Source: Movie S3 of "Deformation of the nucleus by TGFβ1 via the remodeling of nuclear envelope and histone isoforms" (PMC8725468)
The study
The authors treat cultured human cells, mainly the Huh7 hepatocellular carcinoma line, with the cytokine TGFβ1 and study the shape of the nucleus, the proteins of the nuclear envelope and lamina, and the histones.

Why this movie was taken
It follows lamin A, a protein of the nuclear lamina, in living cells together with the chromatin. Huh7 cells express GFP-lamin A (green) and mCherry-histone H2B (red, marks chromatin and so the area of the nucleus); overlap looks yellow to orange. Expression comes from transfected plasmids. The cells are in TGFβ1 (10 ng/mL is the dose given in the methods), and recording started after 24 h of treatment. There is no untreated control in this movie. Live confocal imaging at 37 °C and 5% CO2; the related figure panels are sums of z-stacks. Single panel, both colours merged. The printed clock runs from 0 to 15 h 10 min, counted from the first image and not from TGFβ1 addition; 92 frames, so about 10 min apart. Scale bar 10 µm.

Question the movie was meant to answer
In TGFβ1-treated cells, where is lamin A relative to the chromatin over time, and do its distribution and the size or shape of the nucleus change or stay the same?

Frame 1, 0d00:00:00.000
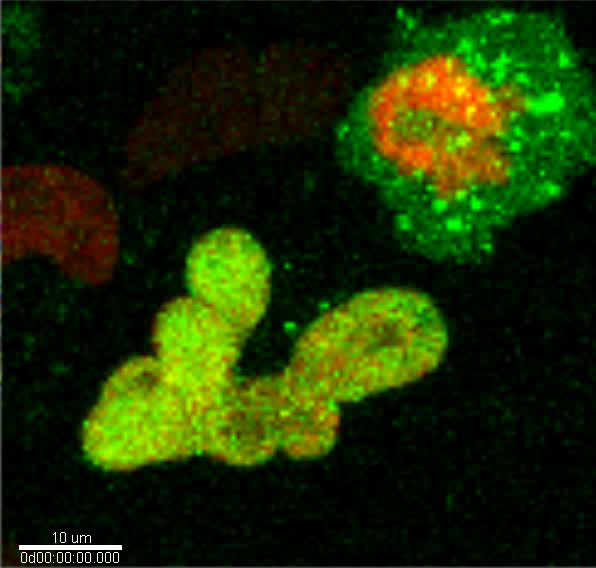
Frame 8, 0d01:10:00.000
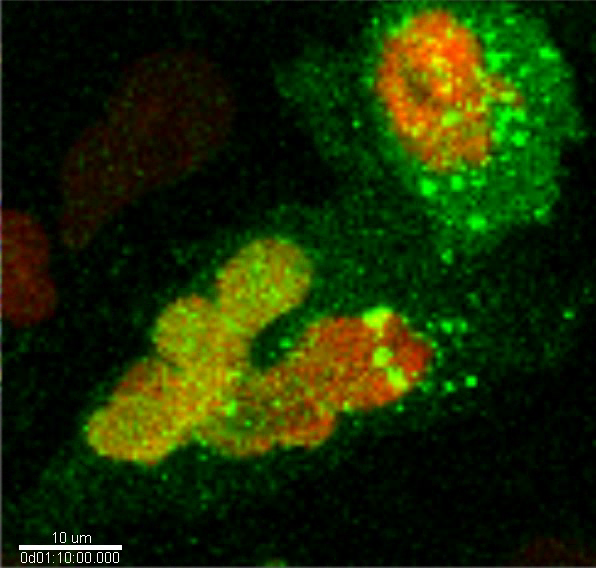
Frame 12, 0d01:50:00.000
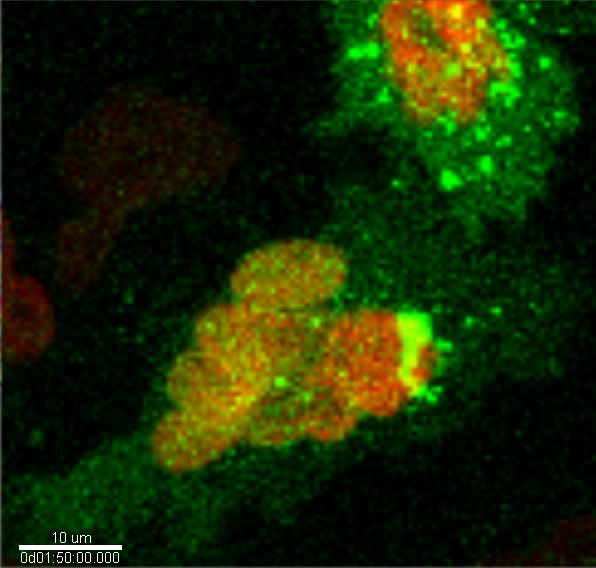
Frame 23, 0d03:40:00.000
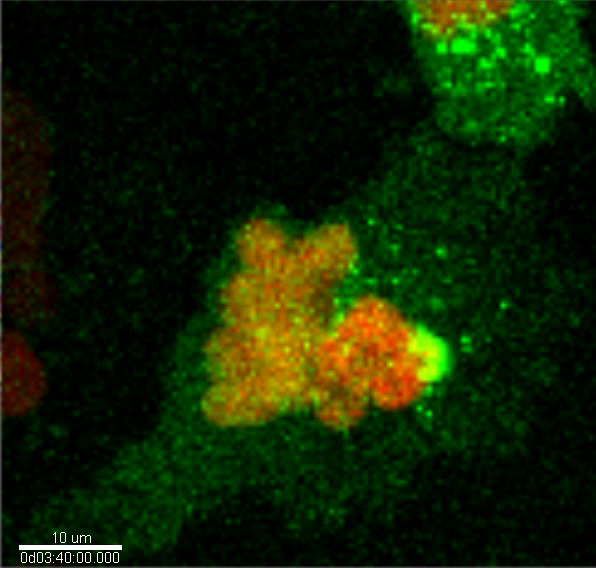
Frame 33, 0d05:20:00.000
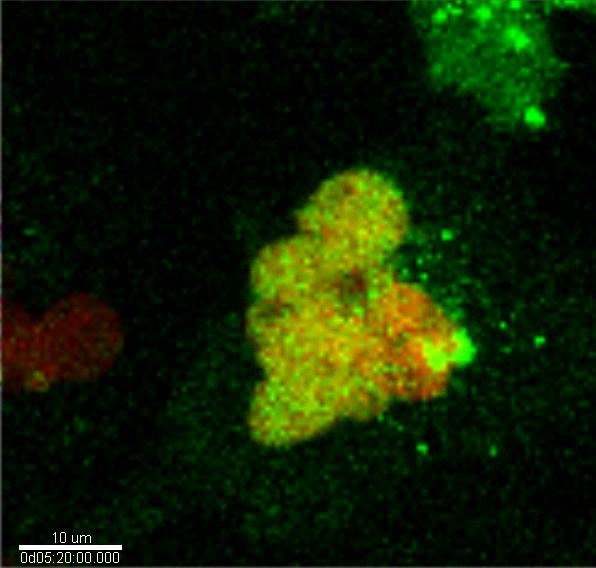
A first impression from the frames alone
Lamin A leaves the breached lobe much faster than the connected lobes, so slow drainage through necks may not be the whole explanation. Seen: the breached lobe loses most of its lamin A signal relative to H2B within one or two frames, whereas the other lobes fade over an hour or more and a clear lobe-to-lobe difference lasts for hours. The second rupture shows the same step between touching lobes. Known: a freely diffusing protein should even out across micrometre-wide necks within minutes. Inferred: either the real connections are far narrower than they look, or lamin A elsewhere is bound and released slowly while the lamina in the breached lobe is actively taken apart, for example by cytosolic kinases entering there, or is drawn into the scar. This weakens the simple drainage account in the notes.

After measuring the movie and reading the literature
Ruptured nuclear lobe empties before its neighbours
In three filmed cancer cells, when one lobe of a misshapen nucleus burst, tagged lamin A dropped there within about ten to twenty minutes while distant lobes kept most of theirs; in the one cell that also carried a small free nuclear protein, that protein fell equally in all lobes, so lamin A did not behave like a freely draining liquid there.

What could not be tested comes first: nobody photobleached across a neck, the movies are z-sums, and nothing here reports kinases. The cause is therefore inferred.

What is seen is solid. In 4 of 4 large ruptures, in 3 of 3 cells with tagged lamin A, the signal falls fast near the breach and little far away. In Movie S3, lamin A relative to H2B within 12 µm of the breached tip drops from about 1.4-1.5 to 0.52 in one ten-minute interval, while lobes beyond 24 µm lose about 8% and need an hour or more to reach 0.9-1.0. The second rupture repeats this without masking. A small third event is too weak to count. Total H2B and a neighbouring cell show no steady bleaching. Two corrections: the lobes beside the breach also lose about 40-50% at once, and the gap does not always last for hours; in S5 it closed in 40-60 minutes.

Is slow drainage through necks enough? One cell gives a partial test. In S5, GFP-NLS falls to the same level at every distance in one frame while lamin A falls only within about 14 µm. A pure neck account would not predict that. But GFP-NLS can leave each lobe through its own pores when import fails, and it stayed above the level measured around the nucleus. In S4 the two sides of a neck behave so independently that necks, or even a second nucleus, may explain that cell.

The simplest reading, about even odds, is that distant lamin A is bound and released slowly. Photobleaching finds most rim lamin A immobile for an hour (PMC539277), and the nearest known work separates a mobile pool from stationary lamina at ruptures (PMC8909658). That does not explain the fast loss near the breach. Lamin A there may be more soluble beforehand or be released locally. The outline does break into patches, yet in S4 lamin B1 persists where lamin A falls. Scar capture looks minor, but about 45% of the lost signal is undetected.

The source paper says lamin A 'partially disassembled and leaked' and pictures the red lobe in Fig. 3C; it plots nuclear area, clusters and total GFP-NLS, not lobes. What remains new is modest: distance-graded loss in three cells and its split from a free protein in one, all in TGFβ1-treated Huh7 cells expressing tagged lamin A.

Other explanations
1. Narrow or closed necks, or separate nuclei (about 25% as the main cause in S3, more in S4). For: loss steps coincide with lobes; the middle and far lobes plateau and refill before the breached lobe. In S4 lamin A fell left of a neck (84/51 to 35/37, frames 23-25) while the right side stayed at 64-100 for over 2 h, and left H2B rose (about 89 to 126) with no such rise on the right, as two independent compartments would; a second nucleus cannot be excluded. Against: GFP-NLS evened out within one frame in S5 (1 cell, pore caveat).
2. Local release of assembled lamin A in the breached lobe, for example by cytosolic kinases (about 15-20%, may coexist). For: its outline breaks into patches by frames 3-5 and loss is far faster than published exchange. Against: no phosphorylation data; loss is graded into neighbours in both measured S3 ruptures; in S4 lamin B1 persisted (107 to 110 and above) where lamin A fell 51 to 37, so the whole lamina is not dissolved.
3. Lobes that rupture hold more soluble lamin A beforehand. S4's breached lobe was poor in lamin B1 (20 against about 95) but lamin A-rich. Against: the next, lamin B1-rich part also lost lamin A. Mobility untested.
4. Drawn into the scar: minor on what is visible, but patches saturate and about 45% of the loss is undetected.
5. Bleaching, focus, H2B compaction: not the main cause.

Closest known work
Nearest: PMC8909658 (passages opened): a mobile, partly Ser22-phosphorylated nucleoplasmic lamin A pool moves to ruptures while adjacent lamina stays relatively immobile. Same: two pools with different speeds at rupture. Differs: laser wounds followed for minutes, accumulation rather than loss by lobe.
PMC539277 (passages opened): about 80% of rim GFP-lamin A immobile for an hour. Differs: no rupture, no lobes.
PMC9617480 (passages opened): nucleoplasmic lamin C, and overexpressed lamin A, recruited as an NLS reporter leaks. Differs: no distance-dependent loss.
PMC11645434 (passages opened): lamin A reaches ruptures more slowly than lamin C; small nucleoplasmic pool.
PMC5527285 (passages opened): rupture of deformed nuclei, mCherry-NLS equalising, chromatin free of lamin A and B1; no lamin A kinetics between lobes in the passages read.
Left as new: the distance-graded lamin A loss in 4 ruptures of 3 cells, and its split from GFP-NLS in 1 cell. Three searches gave no direct match in titles and openings; that is not proof of absence.

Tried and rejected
Exponential fit to the far-lobe decline: unconstrained (errors larger than values, negative floor), so no half-time is claimed. First S5 analysis used a moving reference; replaced by a per-frame corner reference with block bootstrap and then a fixed reference point with H2B normalisation, same result at frames 3-4. Bright-pixel mask in a check biased far lobes; second rupture repeated without it. The third S3 event did not give a clear near-only step and was dropped. GFP-NLS against the cytoplasm ring did not show full equalisation. Far-distance bin 32-60 µm is noisy at frames 68-69 and not used. S6 has no lamin A. Bleaching, focus, compaction and saturation rejected as main causes.

